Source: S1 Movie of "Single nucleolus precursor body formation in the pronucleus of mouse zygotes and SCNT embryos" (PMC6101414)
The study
The authors change the amount of NPB material in mouse eggs, by injecting extra NPBs or extra spindles, and ask what sets the size and number of NPBs in the pronuclei of fertilized, parthenogenetic and cloned embryos. NPBs are the transcriptionally inactive nucleoli of oocytes and zygotes.

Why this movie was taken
It shows a fertilized embryo for comparison with cloned ones. A mature (metaphase II) B6D2F1 oocyte received mRNA for EGFP-NPM2 (green, an NPB component that is also an oocyte nuclear protein) and H2B-mCherry (red, chromosomes), then a sperm head by ICSI. The label reads ICSI+Sham; sham controls got a little medium instead of an extra NPB. Left: fluorescence, maximum projection of 51 planes 2 µm apart; overlap looks yellow. Right: apparently transmitted light with fluorescence overlaid (layout not stated). Imaging began just after ICSI, every 2 min; the clock (h:mm) runs 00:00 to 03:32. Scale bar 20 µm.

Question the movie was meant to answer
How do the number, size and position of NPBs change over time during pronuclear formation after ICSI?

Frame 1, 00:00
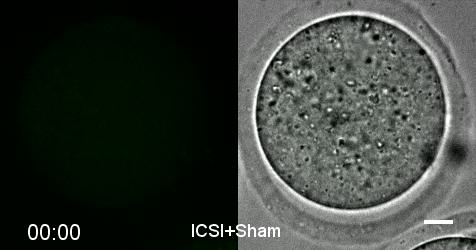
This is a mouse egg just after a sperm head was injected, held within its zona pellucida. It carries two genomes: maternal chromosomes arrested on the metaphase II spindle and compact, protamine-packed sperm chromatin. From other work, NPBs disassemble when the oocyte's nucleus breaks down at maturation, and their material, entirely maternal, disperses into the cytoplasm. Normally, the fertilizing sperm triggers calcium oscillations that lower CDK1 activity. The egg then completes meiosis II and extrudes a second polar body, while egg factors, NPM2 among them, help exchange sperm protamines for histones. Nuclear envelopes form around both chromatin sets, and the pronuclei import the stored material and rebuild NPBs. The movie asks how this shared, finite pool is divided: how many NPBs appear, where, and how they grow or fuse.

For now the egg is still in its pre-pronuclear state. EGFP-NPM2 gives only a faint, even haze through the cytoplasm, as expected for a dispersed pool with no nucleus to concentrate it, though reporter translated from the mRNA may also still be scarce. H2B-mCherry marks no chromosomes yet, probably for lack of protein or signal, since both genomes must be present. In transmitted light the cytoplasm is granular, probably with vesicles and lipid droplets, without a recognizable pronucleus or NPB.

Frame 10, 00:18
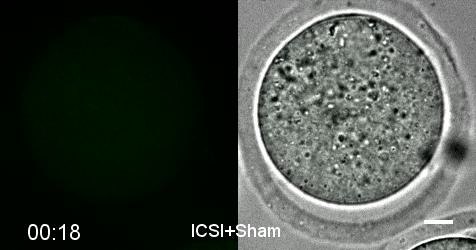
The egg has not begun to build pronuclei in these 18 minutes, but its EGFP-NPM2 pool is growing. The signal rises by roughly a tenth and stays evenly spread through the cytoplasm, with no focus that would mark import into a nucleus or assembly of an NPB. Slow translation of the injected mRNA probably explains the gain. H2B-mCherry still reveals neither genome, so the movie cannot show whether anaphase II or sperm decondensation has started.

From about 00:16 a granule-poor zone stands out just beneath a stretch of cortex that begins to flatten, flanked by two dark clumps of granules. It probably marks the maternal spindle, which excludes large organelles, although no marker shows microtubules. Elsewhere granules and vesicles gradually change places or drift through the focal plane without streaming in one direction, and no second polar body bulges from the surface. In mouse eggs, nuclear envelopes can form only after CDK1 activity falls and meiosis ends. Until then, NPB material probably stays dispersed because it has no nucleus to gather in.

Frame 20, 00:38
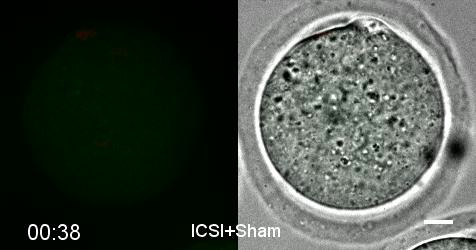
The egg has resumed meiosis and is already separating its maternal chromatids: H2B-mCherry reveals one chromatin patch near the cortex at 00:24, and a fainter second one from 00:26 at the other end of the clear zone. By 00:32 they lie about a fifth of the egg's diameter apart. They are most likely the sister chromatid sets of anaphase II, on a spindle lying along the surface. Anaphase therefore began before the reporter could show it. By 00:38 the brighter set hugs the cortex while the other sits deeper, which fits spindle rotation. The cortex beside the outer set flattens, and from 00:34 a small clear bulge rises over the deeper set. In other mouse eggs, two actin-rich protrusions form above the two sets at this stage, and only one becomes the polar body (PMC8448345), so the fate of this bulge is open.

A third faint patch, deep in the egg and far from the spindle, appears at 00:36 to 00:38. It is probably sperm chromatin taking up H2B-mCherry as histones replace protamines. The gradual appearance of all three supports the earlier guess that reporter protein was scarce. EGFP-NPM2 remains diffuse and is now about a third stronger than at the start. It marks no NPB, as expected before pronuclei exist to concentrate it.

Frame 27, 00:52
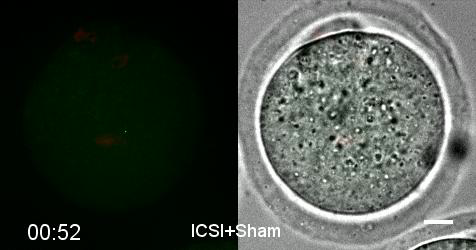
The egg is completing meiosis II by sorting one maternal chromatid set into a second polar body. From about 00:40 a thin lens of cytoplasm gathers under the zona over the outer H2B-mCherry mass, and by 00:52 that mass lies beyond the egg's rounded edge while its sister has moved deeper into the egg. Actomyosin constriction at the spindle midzone probably made this split, though the frames cannot show whether abscission is complete. The bulge over the inner set flattens by 00:40 to 00:42. This fits other mouse eggs, where the protrusion above the retained set collapses late in spindle rotation (PMC8448345).

The retained maternal set is faint with a darker centre, either a ring of telophase chromosomes seen at an angle or early decondensation. The sperm chromatin has become brighter and longer, consistent with continuing H2B-mCherry loading and protamine replacement. EGFP-NPM2 rises slightly again but stays diffuse and concentrates on neither genome, so NPB assembly is not yet visible. The one-frame speck near the sperm chromatin is probably noise.

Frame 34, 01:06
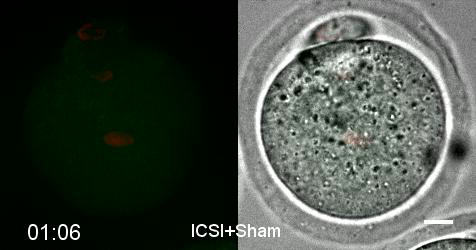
The egg has now set off a distinct second polar body. From about 01:00 the flattened pocket fills out into a rounded cell, still tight against the egg, with its own cytoplasm and an H2B-mCherry arc of discarded maternal chromatids; whether a midbody bridge remains cannot be seen. The retained set moves farther from the cortex. A bright zone with few large granules develops between it and the polar body, probably the remnant of the anaphase spindle, which excludes organelles, though no marker shows microtubules. This set now looks small and compact, so its open centre at 00:52 was more likely a telophase chromosome ring seen at an angle than early decondensation.

The sperm chromatin is ahead: it has grown steadily into a brighter, smoother oval, as expected while maternal histones replace protamines and the chromatin disperses. EGFP-NPM2 still gathers on neither genome, so there is no sign of nuclear import or NPB assembly, and the NPB pool probably remains cytoplasmic.

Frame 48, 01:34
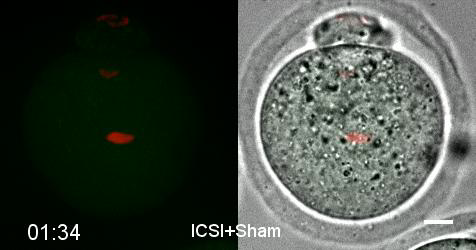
The sperm chromatin has switched from dispersing to condensing. It is widest and dimmest up to about 01:16, then from 01:20 to 01:24 draws into a narrower, brighter body that stays compact to 01:34. In other mouse eggs, paternal chromatin also recondenses around telophase II, after protamines give way to maternal histones and before the pronucleus swells. Compaction concentrates H2B-mCherry, although continued loading probably adds to the brightness, since the polar body chromatin brightens too.

The retained maternal set remains small and compact. The pale zone between it and the polar body shrinks as granules move back in, fitting disassembly of the spindle remnant. The polar body rounds up and a cleft deepens around its contact with the egg, while its chromatin lies on the side away from the egg.

EGFP-NPM2 stays diffuse in the egg and faint in the polar body, which has probably taken a small share of the dispersed pool. Neither genome concentrates it, so import-competent pronuclei and NPBs are not yet evident.

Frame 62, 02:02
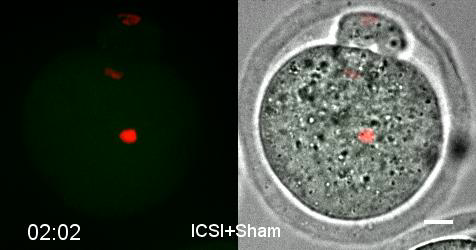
The sperm chromatin has drawn together into a compact, rounded mass, probably the last step before its pronucleus swells. It stays elongated until about 01:44, shortens noticeably by 01:52, and is nearly round and brighter by 02:02. Rounding fits chromatin gathering into a single unit as a nuclear envelope starts to form around it, but turning of an elongated body toward the viewer could contribute, and no marker shows the envelope. Continued H2B-mCherry loading may add to the brightness.

The retained maternal set brightens by about two thirds without growing. It stays a short bar, so it is probably still loading H2B-mCherry and has not visibly begun pronuclear expansion. The polar body chromatin brightens too, and its long arc shortens to about half its length, by compaction or by turning. The polar body shifts sideways along the egg and a gap opens between their surfaces, suggesting loosening contact after cytokinesis, although abscission cannot be judged.

EGFP-NPM2 has levelled off in the cytoplasm since about 01:30 and still concentrates on neither genome. Effective nuclear import is therefore not yet evident, and NPB number and position remain undecided while the material is probably still dispersed.

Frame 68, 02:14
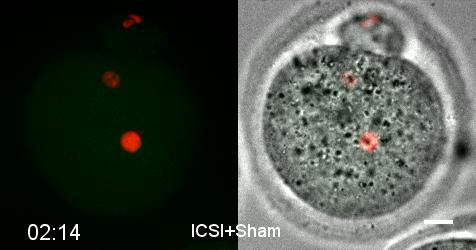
The egg is now turning both genomes into pronuclei. The sperm chromatin is round by about 02:04 to 02:06, then widens by roughly a quarter, mostly after 02:08, into a smooth disc. It stays round as it grows, which favours enclosure by a new envelope over the turning considered at 02:02. The maternal set follows within minutes, changing from a bar to a mottled, rounded body by 02:12 to 02:14, with two or three brighter clumps of H2B-mCherry. Both probably now swell by importing protein and adding membrane. The polar body chromatin stays a condensed, bent strip.

EGFP-NPM2 begins to rise above the cytoplasmic level in the paternal pronucleus from about 02:12, and more weakly in the maternal one by 02:14. Import therefore probably starts first in the paternal pronucleus, although its brighter chromatin makes a weak NPM2 signal harder to isolate. In transmitted light, several small dark spots lie within the paternal chromatin at 02:12, and at 02:14 each pronucleus shows a dark centre. These could be early NPBs, but the focus shifts at 02:14 and overlying granules look similar. EGFP-NPM2 outlines no distinct NPB, so their number cannot yet be counted.

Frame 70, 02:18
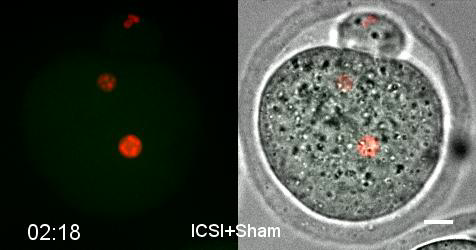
Both pronuclei now appear to be importing protein as they swell. EGFP-NPM2 rises in the maternal and paternal pronuclei while the cytoplasm stays an even haze, which strengthens the accumulation noted at 02:14 and implies working envelopes and nuclear pores. The paternal pronucleus is ahead, with about twice the gain of the maternal. Each widens by up to a tenth, and the maternal one becomes rounder. The polar body chromatin remains a condensed, bent strip.

Inside both pronuclei, H2B-mCherry gathers into several brighter, rounded patches separated by dim gaps, in the paternal one around a dim centre. The patches could be several small NPBs forming in parallel and taking up histone, with the gaps as ordinary nucleoplasm. They could also be clumps of unevenly decondensing chromatin, or the gaps could be the NPBs. EGFP-NPM2 is spread almost evenly across patches and gaps, so it does not yet decide between these, and a count is still unsafe. The single dark centre seen in each pronucleus in transmitted light at 02:14 is gone by 02:16, when the focus differs and small bright spots appear instead, so it was probably not one stable NPB.

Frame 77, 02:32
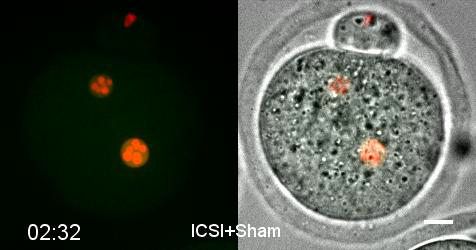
Both pronuclei are now assembling several NPBs in parallel as they swell. Their H2B-mCherry-rich patches sharpen by 02:22 to 02:24 into smooth, round bodies separated by dim seams, and by 02:32 these lie in a dimmer nucleoplasm: roughly five or six in the larger paternal pronucleus and about five smaller ones in the maternal. Overlap in the projection makes exact counts and any fusion uncertain.

The bodies stand out mainly by H2B-mCherry, about twice the level of the nucleoplasm, whereas EGFP-NPM2 is only slightly higher in them than around them. NPM2 binds histones, so NPBs probably capture imported H2B-mCherry early, while the NPM2 reporter is still filling the nucleus. Rounded chromatin clumps cannot yet be excluded.

Both pronuclei widen by about a quarter. EGFP-NPM2 rises throughout each, most clearly after 02:24, supporting sustained import from the shared cytoplasmic pool. They do not approach each other. The polar body chromatin stays compact without visible NPM2 enrichment, suggesting that it has not formed a comparable importing nucleus.

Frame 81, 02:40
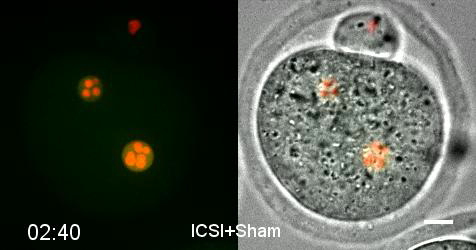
Both pronuclei keep importing NPM2 and swelling, while their NPBs shift from forming to consolidating. EGFP-NPM2 rises in the nucleoplasm but now faster in the bodies, which begin to stand out in this marker as well as in H2B-mCherry, as NPBs should. The cytoplasmic haze starts to dim, the first sign that import draws the shared pool down. The paternal pronucleus widens by about a tenth; the maternal one grows less. The maternal NPBs, about five at 02:32 to 02:34, resolve by 02:40 into three prominent round bodies and one smaller one. Fusion of liquid-like droplets probably explains this drop, although no single merger is clear and overlap in the projection could hide a body. The paternal pronucleus still holds about four or five, some touching. Their roundness and persistence as the nucleus expands favour NPBs over chromatin clumps.

The maternal pronucleus moves steadily sideways by nearly half its diameter, widening its distance from the paternal one. The polar body chromatin shifts the opposite way, so drift of the whole embryo cannot explain this; cytoskeletal transport or cytoplasmic flow probably does.

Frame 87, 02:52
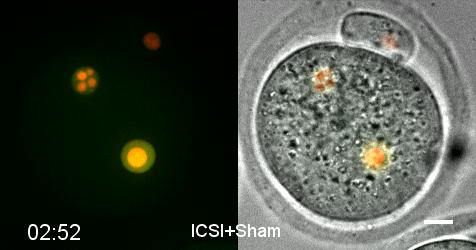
The paternal pronucleus has pooled its several NPBs into one, the clearest fusion so far. Its bodies crowd together from about 02:44, and at 02:48 several are still distinct, some joined in a row; at 02:50 a single smooth sphere replaces them and persists at 02:52. Overlap is unlikely to hide so many bodies behind one round outline, and the sphere's size roughly fits their combined volume. Merging and rounding within one two-minute interval indicates liquid-like NPBs and argues strongly against chromatin clumps. EGFP-NPM2 keeps rising in both body and nucleoplasm, the pronucleus widens by nearly a tenth, and the cytoplasmic signal falls further, so import continues at the expense of the shared pool.

The maternal pronucleus also swells by nearly a tenth but keeps four separate NPBs, now better spaced and about twice as rich in NPM2 as their surroundings, so each pronucleus consolidates independently. It also moves slightly closer to the cortex.

The polar body flattens along the egg. From about 02:40 its chromatin changes from a strip to a round, dimmer mass and gains NPM2 steadily, to several times its cytoplasm. This indicates decondensation inside a small importing nucleus, weakening the 02:32 view that none was forming, but no NPB is visible there.

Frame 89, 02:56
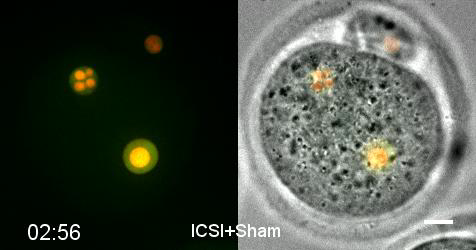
Both pronuclei have entered a quieter phase, in which they keep importing protein without changing their NPB number. The paternal pronucleus keeps one smooth, round NPB, which supports the fusion reported at 02:52 over a brief overlap of bodies. Its EGFP-NPM2 signal rises again, and the NPB and the pronucleus each widen by only a few percent. They may be growing in step, but four minutes is too short to say so or to judge whether the supply of NPB material is running out.

The maternal pronucleus swells by a few percent and keeps the same four NPBs in the same arrangement, the one nearest the polar body's side smallest, while their NPM2 rises by about a quarter. Close neighbours that do not merge are probably held apart by intervening chromatin, or have simply not yet come into contact.

The pronuclei remain far apart. The polar body nucleus stays round and shows the largest relative gain of the three, with NPM2 up by about half in four minutes. This strengthens the reading of an active importing nucleus, which still shows no distinct NPB.

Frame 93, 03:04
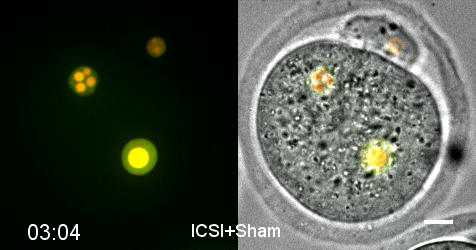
The two pronuclei continue importing EGFP-NPM2 at a stable NPB count, and the polar body nucleus keeps pace. The paternal pronucleus keeps its single round NPB, whose NPM2 signal reaches the top of the display range from about 02:58, so further enrichment there is hidden. The NPB and its pronucleus widen by only a few percent, and the saturated signal may exaggerate the NPB's edge and hide internal structure. Its nucleoplasm gains about a quarter more NPM2, so import is still under way.

The maternal pronucleus retains four separate NPBs, which gain about a third in NPM2 and shift slightly relative to one another without merging. Such small movements suggest that they are not rigidly fixed, but chromatin between them probably still limits contact. The cytoplasm has meanwhile lost more than a quarter of its signal since 02:32, as expected if both nuclei draw on one pool, although bleaching may add to this.

The polar body nucleus widens slightly and gains NPM2 relative to H2B-mCherry, further supporting the small, importing nucleus. Its signal looks mottled by 03:04, with one or two slightly brighter spots, perhaps tiny NPBs beginning to form, although uneven chromatin would look similar. The pronuclei still do not approach each other.

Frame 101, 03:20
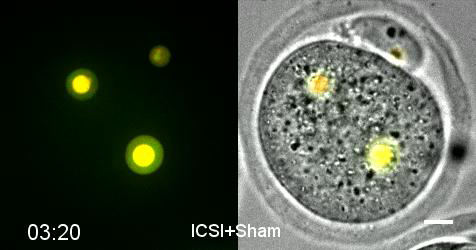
The maternal pronucleus now pools its NPBs as the paternal one did, about half an hour later. Its four bodies persist until 03:16, shifting and partly touching, and by 03:18 one large sphere and one small body remain, so most of the fusion takes no more than two minutes. By 03:20 there is one dominant NPB with a dim patch at its edge, probably the small body still docking or lying behind it. The sphere's size roughly matches the combined volume of the four, favouring liquid-like fusion over dissolution of some and growth of another. Its abrupt brightening probably reflects greater thickness more than a burst of import. Any chromatin barrier suggested earlier was therefore only temporary.

The paternal pronucleus and its single NPB both widen by about 5 to 7%, so the NPB keeps its share of the growing nucleus, although saturated signal may inflate its edge. NPM2 in the nucleoplasm of both pronuclei has stopped rising. The maternal NPB stays smaller, in a smaller pronucleus.

The polar body nucleus gains half as much NPM2 again and from about 03:06 concentrates it in small round foci, one or two at a time and clearly two at 03:18. They are probably tiny NPBs. The pronuclei still do not approach each other, so NPB fusion does not require them to meet.

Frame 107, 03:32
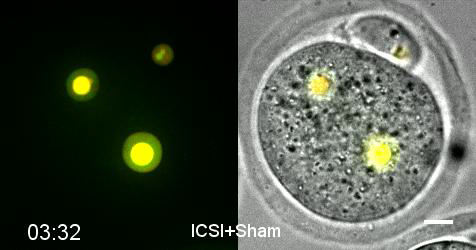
The egg has settled into one dominant NPB per pronucleus, while the polar body nucleus keeps small NPB-like foci of its own. Two stand apart there from 03:22 to 03:28, richer than the nucleoplasm in both NPM2 and H2B-mCherry but relatively more so in NPM2. This supports the earlier suspicion of tiny NPBs and suggests that the polar body inherited a little of the maternal pool. By 03:30 to 03:32 the foci lie close together or touch, as they briefly did at 03:20, so fusion is not shown.

The maternal NPB stays single, supporting fusion at 03:18 over temporary overlap. The dim patch at its edge persists for 12 minutes as a small pointed bulge, so it may be attached chromatin rather than the docking small NPB suggested at 03:20.

Both pronuclei and their NPBs widen by only a few percent, and NPM2 in the nucleoplasm stays level while the cytoplasm has lost roughly a third of its signal since 02:32. Import is probably slowing as the shared pool is drawn down, although bleaching may contribute. The paternal pronucleus shifts slightly toward the maternal one, closing their gap by about a twentieth, too little to establish migration. Here, several small NPBs became one in each pronucleus, larger in the paternal, well before the pronuclei met.

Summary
A fertilized mouse egg must finish meiosis before its two genomes can form nuclei and share one maternal stock of NPB material. H2B-mCherry showed the maternal chromatids already apart near the cortex by 00:26 to 00:32, and a distinct second polar body held one set by 01:06. The sperm chromatin first spread, then recondensed from about 01:20 and rounded up by about 02:04, probably as protamines gave way to histones and an envelope formed. Both genomes swelled into pronuclei by 02:14. EGFP-NPM2 rose in the cytoplasm for the first hour or so, then began entering the paternal pronucleus at about 02:12 and the maternal one by 02:14. Rounded H2B-rich patches appeared in each from 02:16 and sharpened into bodies by 02:24; NPM2 stood out in them from about 02:40. They pooled into one sphere in the paternal pronucleus between 02:48 and 02:50 and, after a four-body phase, into one dominant sphere in the maternal pronucleus between 03:16 and 03:20, most likely by liquid-like fusion. The cytoplasmic signal fell by about a third after 02:32, as expected if the nuclei drain one pool, although bleaching may contribute. The polar body nucleus gained NPM2 from 02:40 and foci from about 03:06.

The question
NPB number is answered clearly for this embryo, size and position only partly. No certain NPB is visible before 02:18. At 02:32 the paternal pronucleus holds roughly five or six and the maternal about five; by 02:52 the paternal has one and the maternal four; by 03:32 each has one dominant NPB. NPBs enlarge mainly by pooling. Afterwards the paternal sphere still widens by about a fifth from 02:50 to 03:32, in step with its pronucleus, although saturated signal may inflate this. The final spheres span about 12% (paternal) and 10% (maternal) of the egg's diameter, a twofold difference in volume. The scale bar gives 17 and 13 µm, but it also makes the egg about 135 µm wide, whereas mouse oocytes measure 70 to 80 µm (PMC4728387). Some 9 and 7 µm is therefore more likely. Separate NPBs are scattered within the pronucleus, whereas each final sphere lies near its centre in projection. Exact counts, individual mergers and depth remain uncertain. Cloned embryos are not shown here. In the paper's other movie, a cloned sham embryo still holds about six separate NPBs at 09:58, so pooling into one is not automatic.

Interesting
1. The polar body nucleus decondenses, gains NPM2 and shows one or two foci from about 03:06, clearly two by 03:18. It may have inherited enough maternal material for tiny NPBs. Enrichment is fairly certain, NPB identity is not. Staining for endogenous NPM2 and electron microscopy could test it.

2. The larger paternal pronucleus imports first, holds the larger NPB and pools its bodies about half an hour earlier. Import capacity may set each pronucleus's share, and chromatin barriers the timing. The difference is clear here, the cause a guess. Measuring volumes across embryos, slowing import, and photobleaching NPBs to test fluidity could separate these.

3. H2B-mCherry concentrates in the bodies before NPM2 clearly does. NPM2 may store surplus histones there. Early enrichment is clear, but overexpression could cause it. In the cloned sham embryo the bodies are likewise H2B-rich at first, then nearly even with the nucleoplasm by 04:40, so the store may be temporary. Single optical sections with a DNA dye, lower H2B doses, endogenous H2B staining and histone-binding NPM2 mutants would test this.

